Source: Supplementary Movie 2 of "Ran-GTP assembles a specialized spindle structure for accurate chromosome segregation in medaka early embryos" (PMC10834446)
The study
The authors made knock-in medaka fish (Oryzias latipes) with fluorescent chromosomes and microtubules, and used live imaging, drugs, mutant proteins and induced protein degradation to study how mitotic spindles form and chromosomes segregate as a large fertilized egg divides into many smaller cells (blastomeres).

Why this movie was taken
It is part of the basic description of divisions in unperturbed embryos, covering about the late morula to early blastula stages. RCC1-mCherry2 (magenta) binds chromatin and marks chromosomes and nuclei; EGFP-α-tubulin (green) marks microtubules, including spindles. There is a single panel: a spinning-disc confocal maximum projection of a few z-planes (z2-4; planes 5 µm thick), with part of one living embryo in view. Frames are 3 min apart; the printed clock runs from 267 to 537 min. Imaging was at 24–25 °C. Scale bar 100 µm.

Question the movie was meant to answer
How do the blastomeres divide and behave over these stages, in the timing of their divisions, their positions, and the appearance of their chromosomes, nuclei and spindles?

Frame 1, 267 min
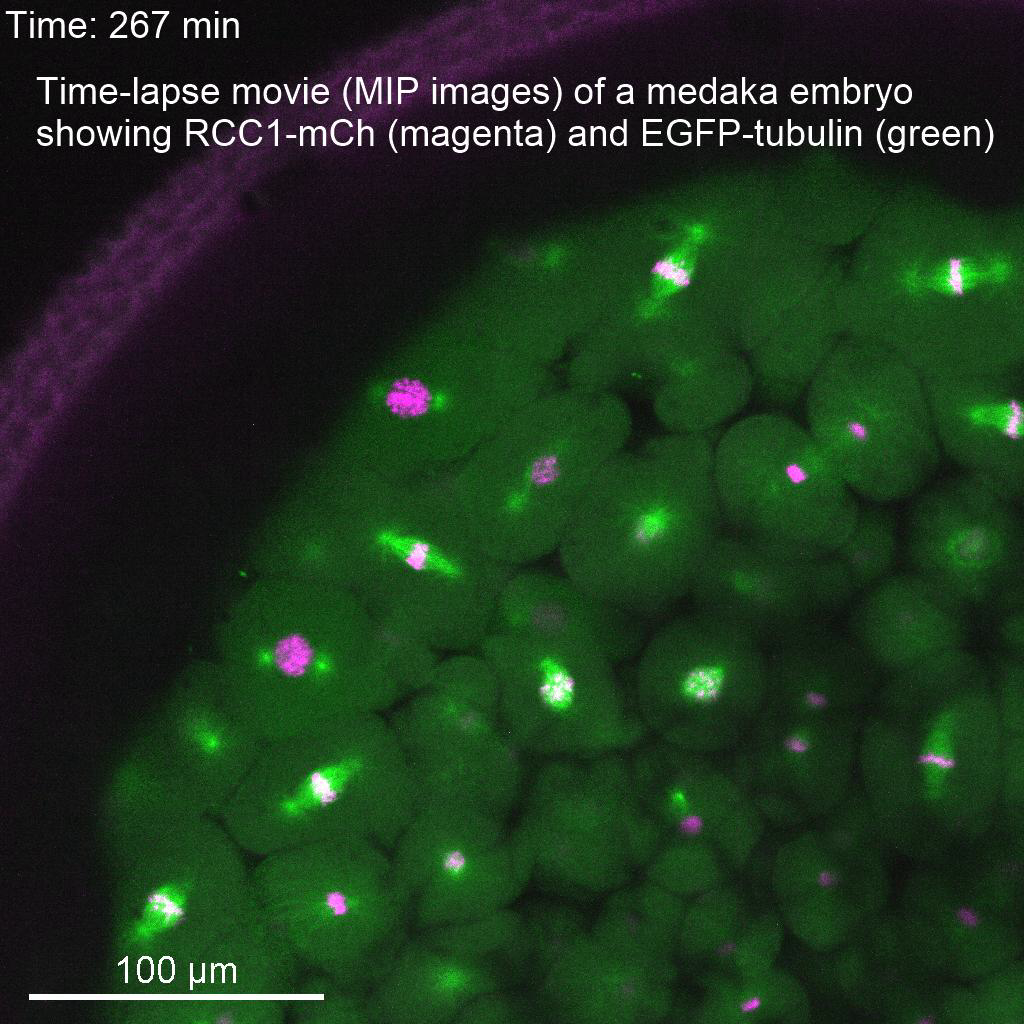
The blastomeres belong to a medaka blastoderm, the cap of cells on the yolk that cleavage builds by dividing egg cytoplasm without growth. In early fish embryos generally, cycles are fast and alternate between S phase and mitosis with little or no gap, and they lengthen and lose synchrony around the mid-blastula transition. Medaka loses strict synchrony earlier: divisions are staggered from the 16-32-cell stage, central cells soon lead the rim, and transcription begins by about the 64-cell stage (PMC3131289). RCC1-mCherry2 follows the chromatin and EGFP-α-tubulin the microtubules, so the movie can test how timing shifts and how spindles perform as cells get smaller.

Most blastomeres with visible chromatin are now in mitosis, but spread across its stages. Two cells near the embryo's edge are in prophase, each with a large, round, condensing nucleus between two separated centrosomes, their spindle not yet built. Other cells have microtubules among their chromosomes, as in prometaphase, and several have aligned them into a tight plate across a bipolar spindle roughly 35 µm long. Paired chromatin masses deeper inside are probably separating sisters. The cells therefore still share a cycle, offset by minutes, with some edge cells apparently lagging; whether this is an ordered wave needs later frames. The outer fluorescent arc is probably the chorion.

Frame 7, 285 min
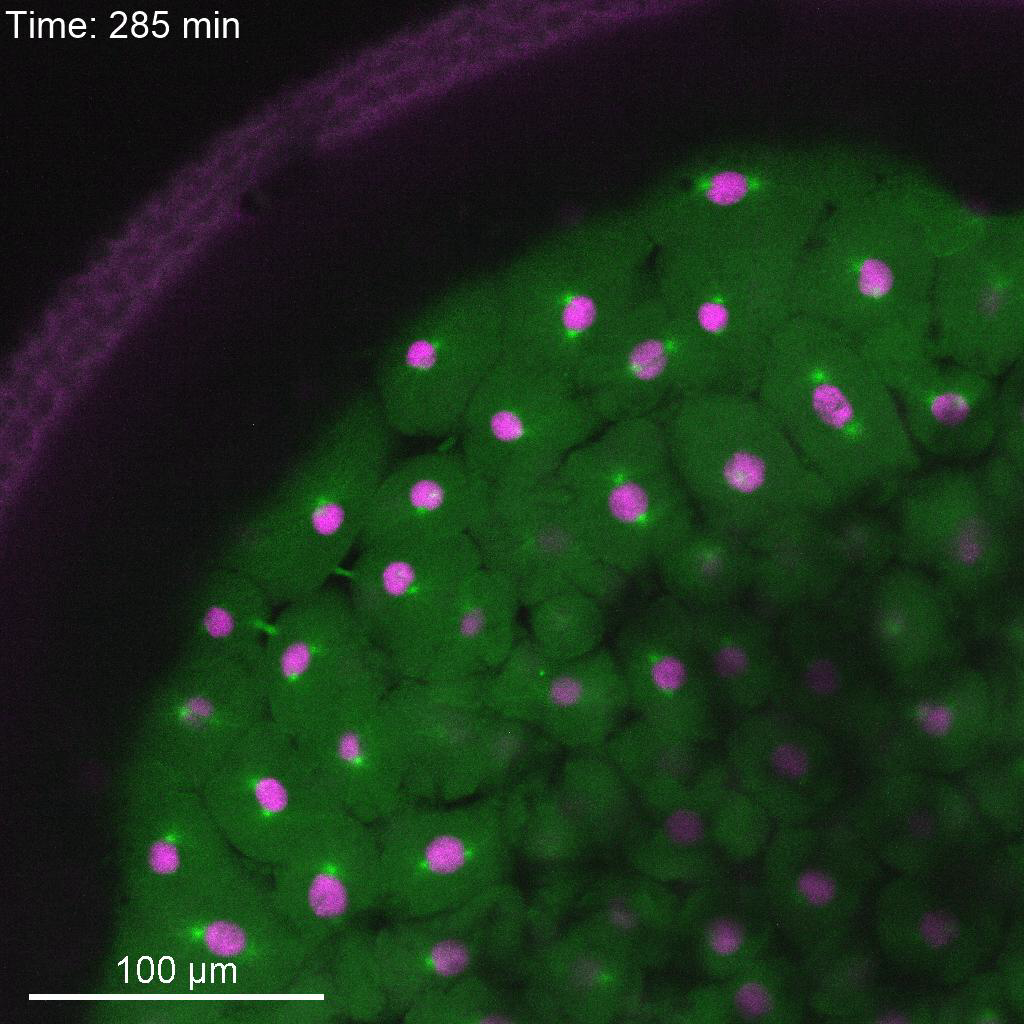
The blastomeres have completed one mitosis across the field and re-entered interphase together: no cell in view has a spindle at 282-285 min, so their cycles remain coupled, though staggered by about 10 min. The two edge cells in prophase at 267 min had metaphase plates by 270 min, held them at 273 min and were separating chromatids by 276 min: roughly 9 min from prophase to anaphase. They were among the last to divide, while many deeper neighbours were already rebuilding nuclei. This supports a rough inside-to-edge order, as reported for earlier medaka cleavages (PMC3131289), though some edge cells divided early.

Sister chromatin swelled from compact masses into round nuclei within about 6–9 min, consistent with decondensation and nuclear import after envelope reassembly. Short tubulin rods between edge sisters are probably midbody bridges, persisting after the nuclei re-formed. The earlier-dividing cells have larger nuclei, many flanked by two separated centrosomes, so poles for the next spindle are being positioned already, probably while DNA replicates.

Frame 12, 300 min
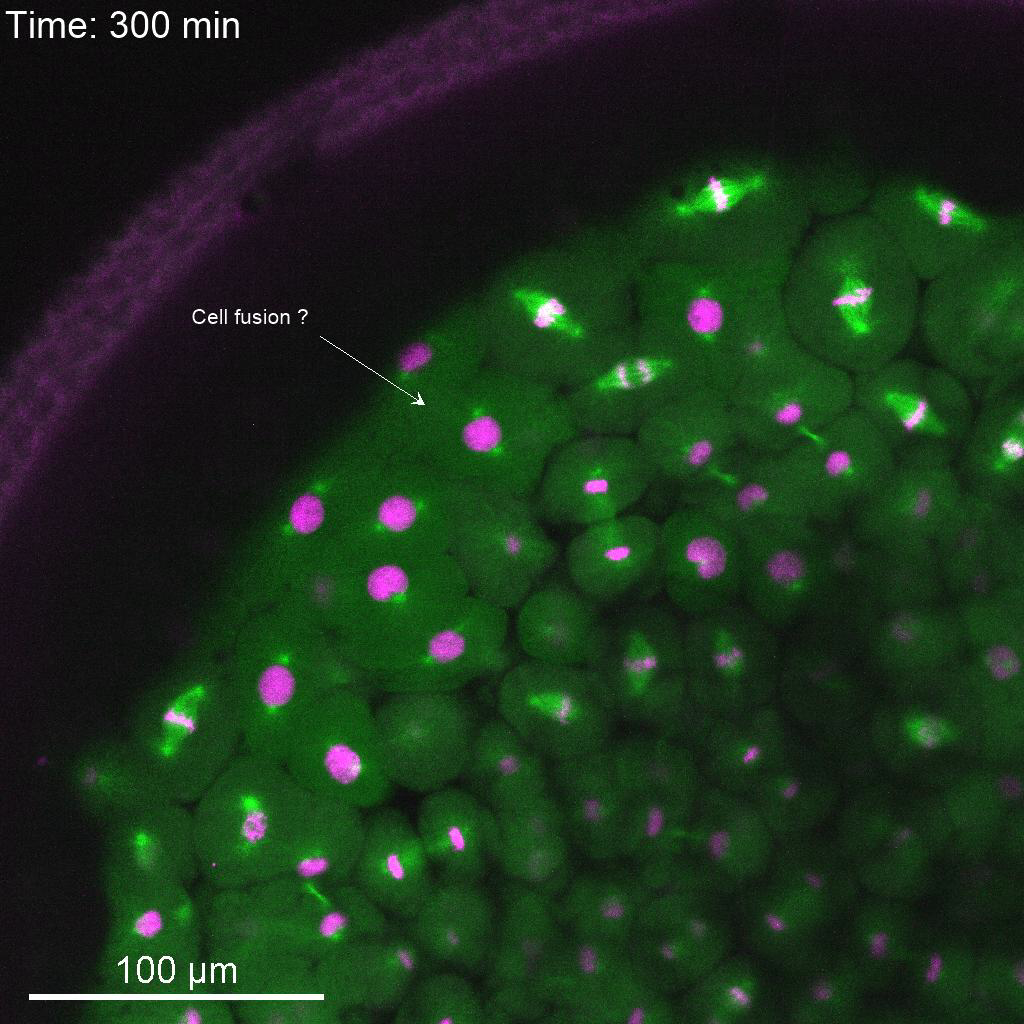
The blastomeres have entered the next mitosis in sequence, and their timing offset has become obvious. Two large cells just inside the edge, whose centrosomes had already separated, built spindles by 288 min, entered anaphase by 294 min, had compact, well-separated sister chromatin by 297 min, and are now rebuilding nuclei joined by midbody-like rods. A neighbour followed about 3 min later. Several edge cells now hold metaphase plates, while a lagging edge cluster remains in interphase with enlarged nuclei. Cells that exited mitosis first tend to re-enter first, so each probably runs its own oscillator with an inherited offset. An early-dividing edge cell shows the inside-to-edge order is not strict.

Within the lagging cluster, the authors mark a possible cell fusion: a gap between cells closed, boundaries faded and the bridges disappeared, yet the nuclei stayed separate. Fusion is possible, but tighter interphase adhesion or a boundary leaving focus could look the same, and there is no membrane marker. Mitotic cells nearby, by contrast, have rounded, distinct outlines.

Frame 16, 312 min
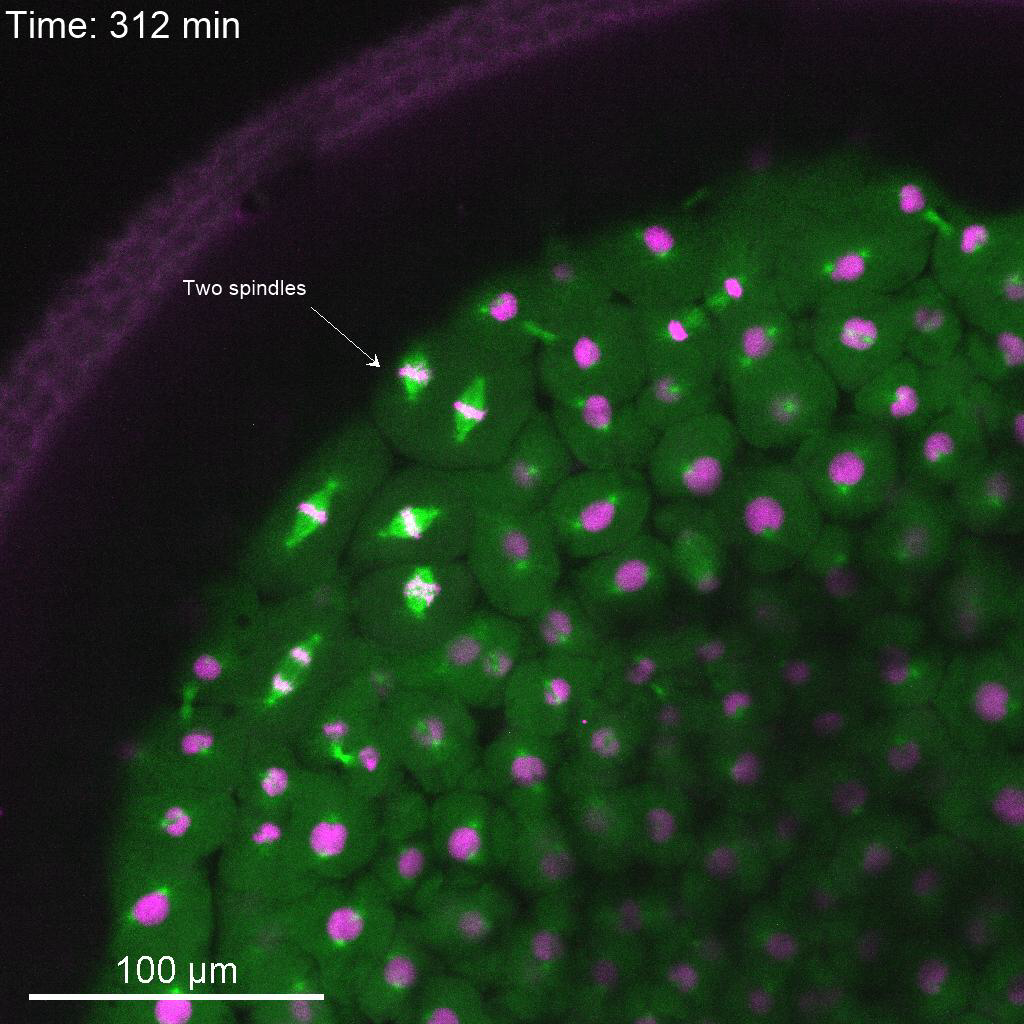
The lagging edge cluster has now entered mitosis as a group, while most other blastomeres are back in interphase. Its chromatin became granular by 306 min as chromosomes condensed. By 309 min spindles had formed from the waiting centrosomes, so the nuclear envelopes probably broke down in between. One cell of the group is already in anaphase and another still has scattered chromosomes, so even these neighbours are offset by minutes.

At the suspected fusion site, a single rounded outline now encloses two bipolar spindles. Their nuclei are not sisters: the outer came from an edge cell that entered anaphase by 276 min, the inner from a separate neighbour that divided at 273 min, each mother with its own outline. Incomplete cleavage of one mother therefore cannot explain the pair, and shared cytoplasm would mean that two cells fused, although cells overlapping in the projection could mimic it. Shared CDK1 activity would explain the near-simultaneous entry, but nearby separate cells entered together too. The two spindles assemble independently: the inner chromosomes form a tight plate while the outer ones are less aligned. Other cluster cells regained distinct outlines around single spindles, so their faded boundaries probably reflected interphase adhesion.

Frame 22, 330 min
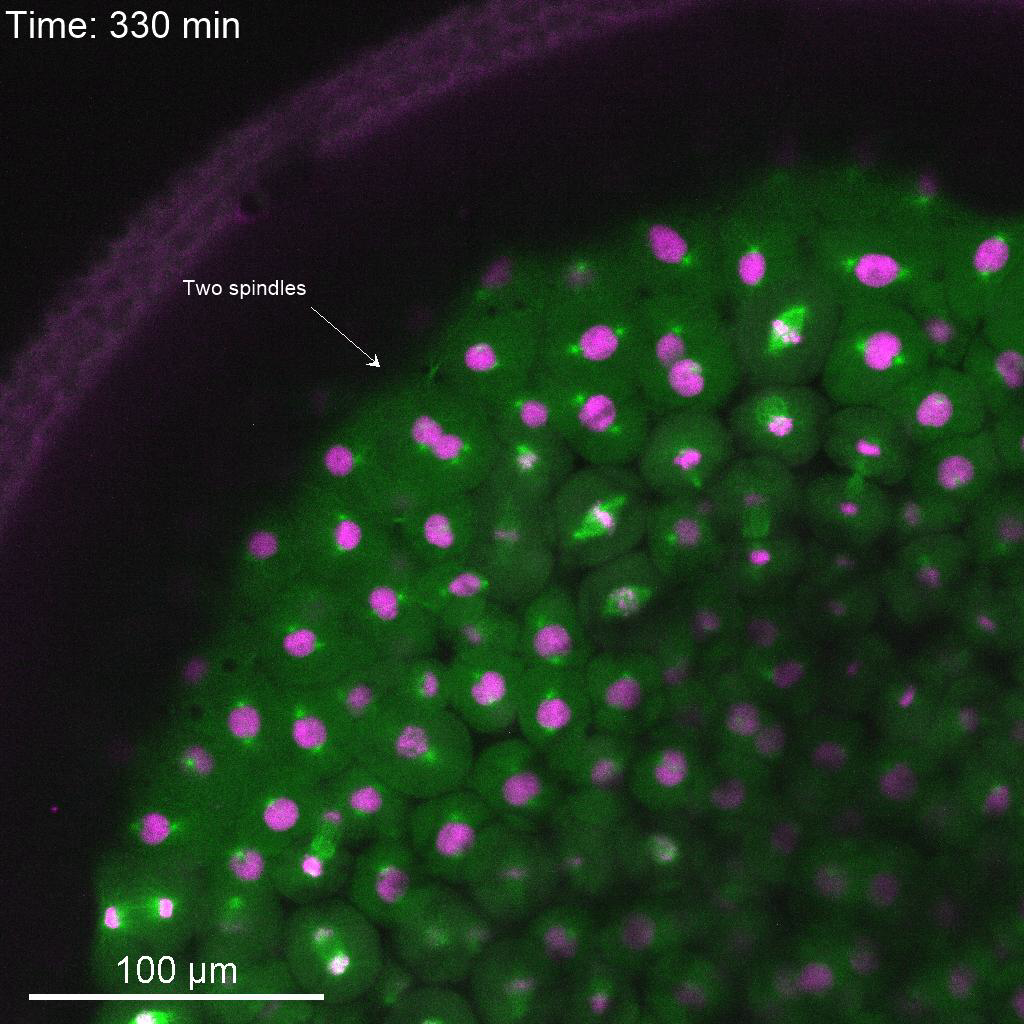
The suspected fused cell has divided across both spindles at once and left a binucleate daughter. Both spindles entered anaphase by 315 min, although the outer chromosomes had been less aligned. The inner sister nuclei from each spindle then drew together inside one outline with no furrow between them, and they now touch, while two midbody-like bridges lingered toward the edge. This strengthens the case for shared cytoplasm: each spindle probably directed cleavage across its own midzone, but nothing partitioned the space between them. Nuclear contact, perhaps through aster or centrosome movements, does not show nuclear fusion; the next mitosis should reveal one spindle or two. The outer spindle's other sister is unclear, probably out of focus.

The rest of the lagging cluster also segregated its chromatin and rebuilt round nuclei by about 321 min. From then on, blastomeres farther inside and along the lower edge started entering the next mitosis, and some have already reached telophase. Neighbouring groups therefore now occupy clearly different cycle phases.

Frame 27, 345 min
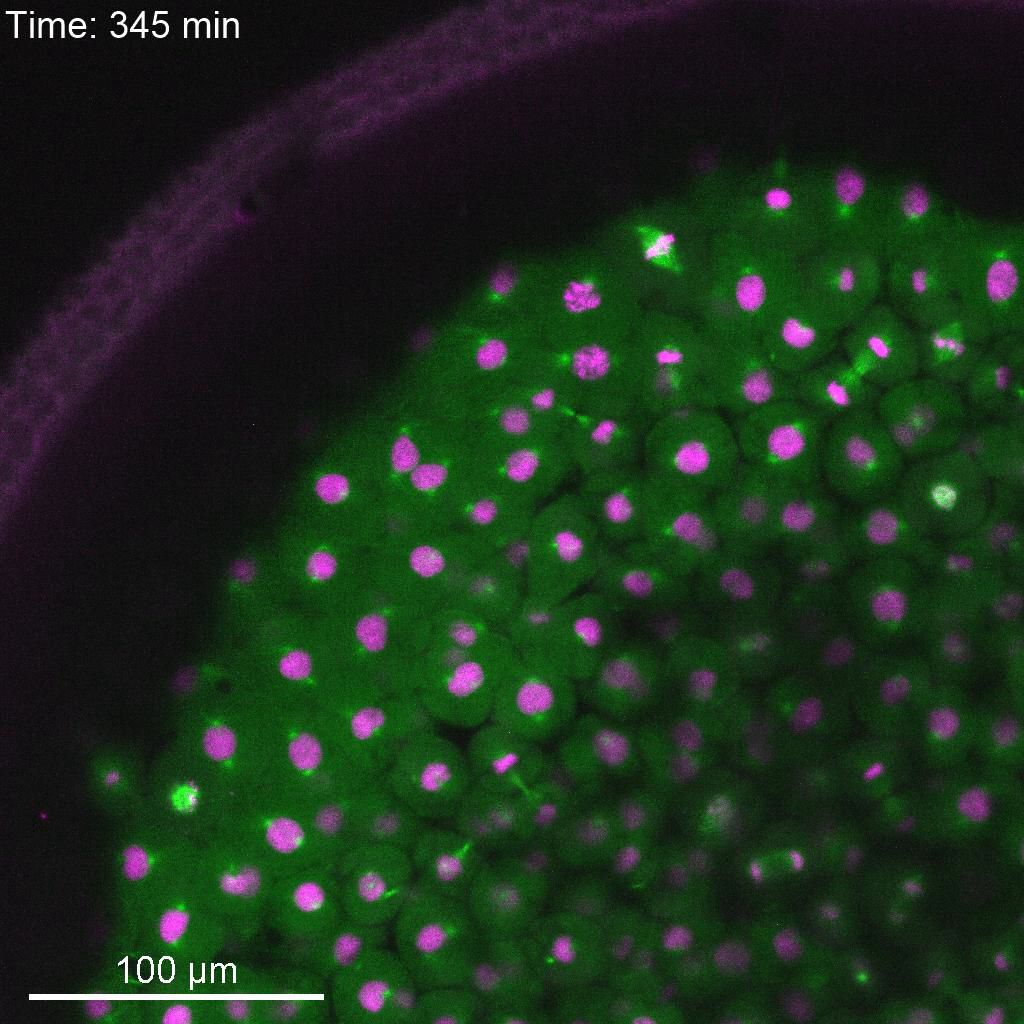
Mitosis has moved outward from the inner blastomeres to their upper edge neighbours, while most of the left edge group stays in interphase, so the offset is now spatially patterned. Inner cells that held spindles at 330 min segregated their chromatin by about 336 min and rebuilt nuclei. A slower cell just outside them went from condensing chromatin at 333 min to anaphase at 342 min, the same roughly 9 min seen earlier, so mitosis itself has not visibly slowed. One upper edge cell now holds a spindle, and two neighbours have the granular chromatin of prophase. The order is still imperfect: a lone left edge cell has entered prometaphase among interphase neighbours, which argues against one trigger shared by the whole group.

The binucleate cell is still in interphase. Its nuclei have enlarged and come apart after touching until 342 min, so they did not fuse. The left edge group last entered anaphase near 312–315 min, about 30 min ago; its previous cycle took about 36 min, so lengthening cannot yet be judged.

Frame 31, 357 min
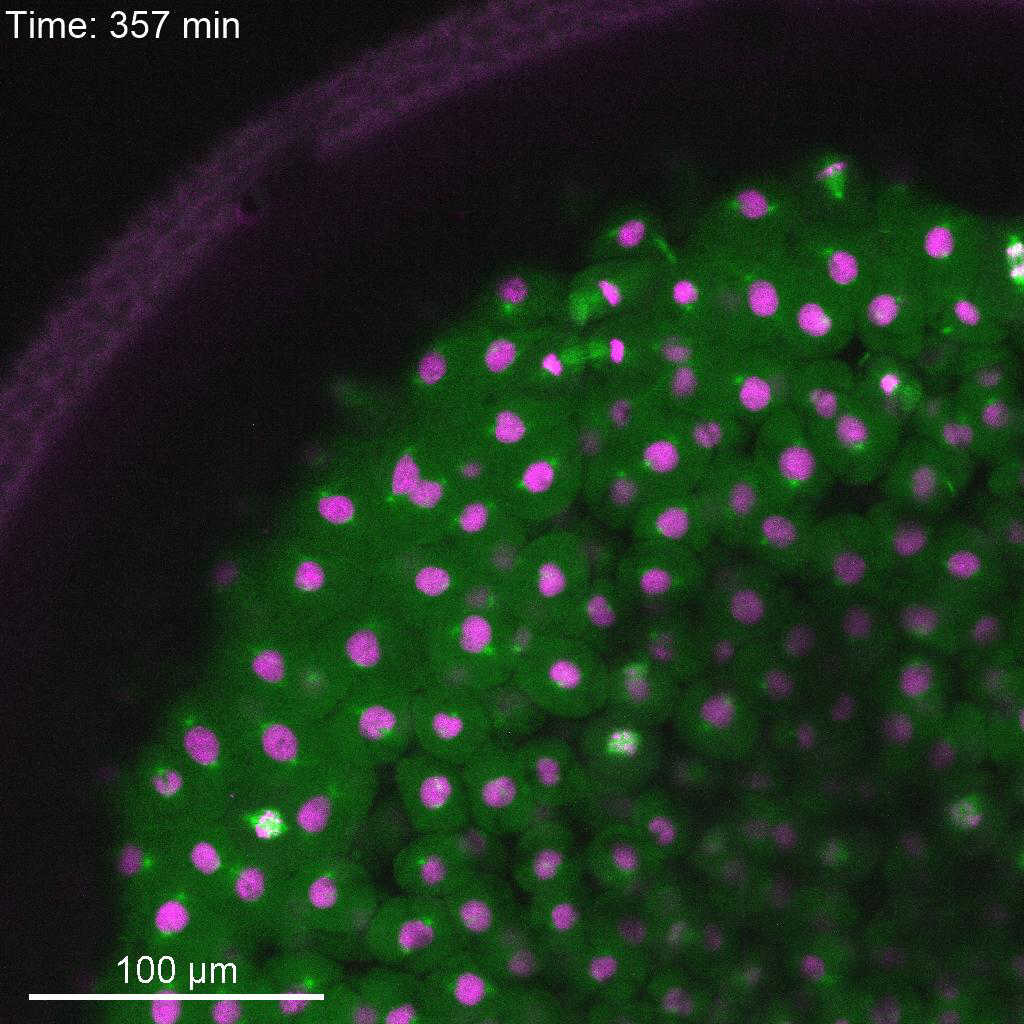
The left edge blastomeres are now spending longer in interphase than in their previous cycle, the first direct sign here that the cycle is lengthening. Their last anaphase was near 312-315 min, so most have gone at least 42 min without dividing, against about 36 min before. Mitosis has not slowed comparably: the two upper edge cells in prophase at 345 min were separating chromatids by 354 min and are now in late anaphase or telophase. The added time is therefore mainly in interphase, probably from slower replication or delayed CDK1 activation. In medaka, cycles of about 30 min are known to lengthen gradually after the 64-cell stage and sharply near the mid-blastula transition (PMC11315934); neither marker reports transcription.

Synchrony has weakened further. The lone left edge cell that entered early has already rebuilt a nucleus, and another nearby has just entered prometaphase, as have a few scattered inner cells, while most neighbours wait.

The binucleate cell also waits, its nuclei again touching or overlapping yet still distinct, so contact appears reversible.

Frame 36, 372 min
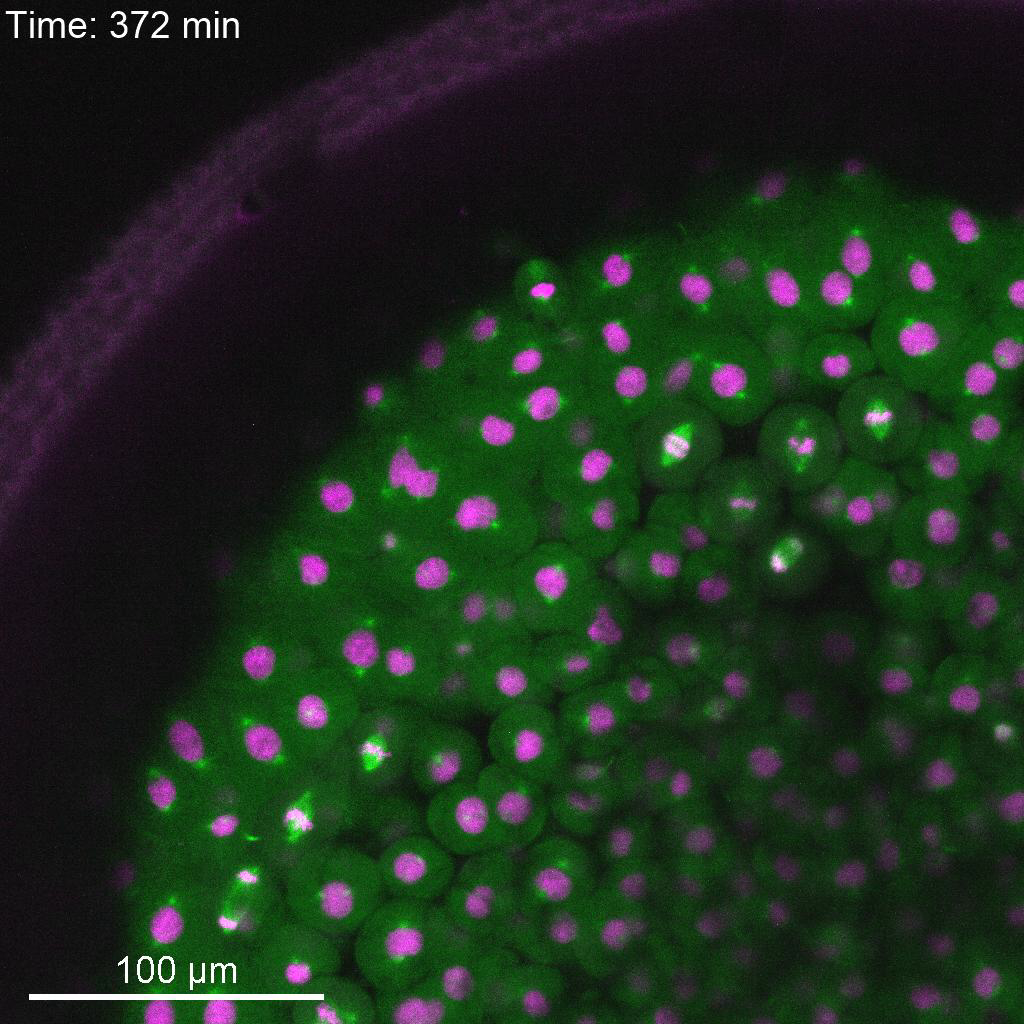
The blastomeres are entering another mitosis as small local groups rather than as one field-wide round. An inner group is active around a dark gap: one cell was in prometaphase by 366 min and is now in anaphase, its next neighbour condensed chromosomes at 366 min and now has an aligned or just-separating set, and three others hold earlier spindles, one with chromosomes still unaligned. A second group inside the left edge follows the same sequence, with one cell going from condensing chromatin at 363 min to anaphase at 372 min. Once committed, cells still take about 9 min, so spindle assembly remains fast.

Most left edge cells stay in interphase, now nearly 60 min after their last anaphase. Many carry separated centrosomes, so pole positioning is not what delays them; replication or CDK1 activation probably is.

Inner interphase cells beside the gaps are also rounded, so rounding alone does not mark mitosis. The binucleate cell still waits. The cleft between its nuclei closed by about 363 min, and their chromatin signals now run together, although two lobes remain.

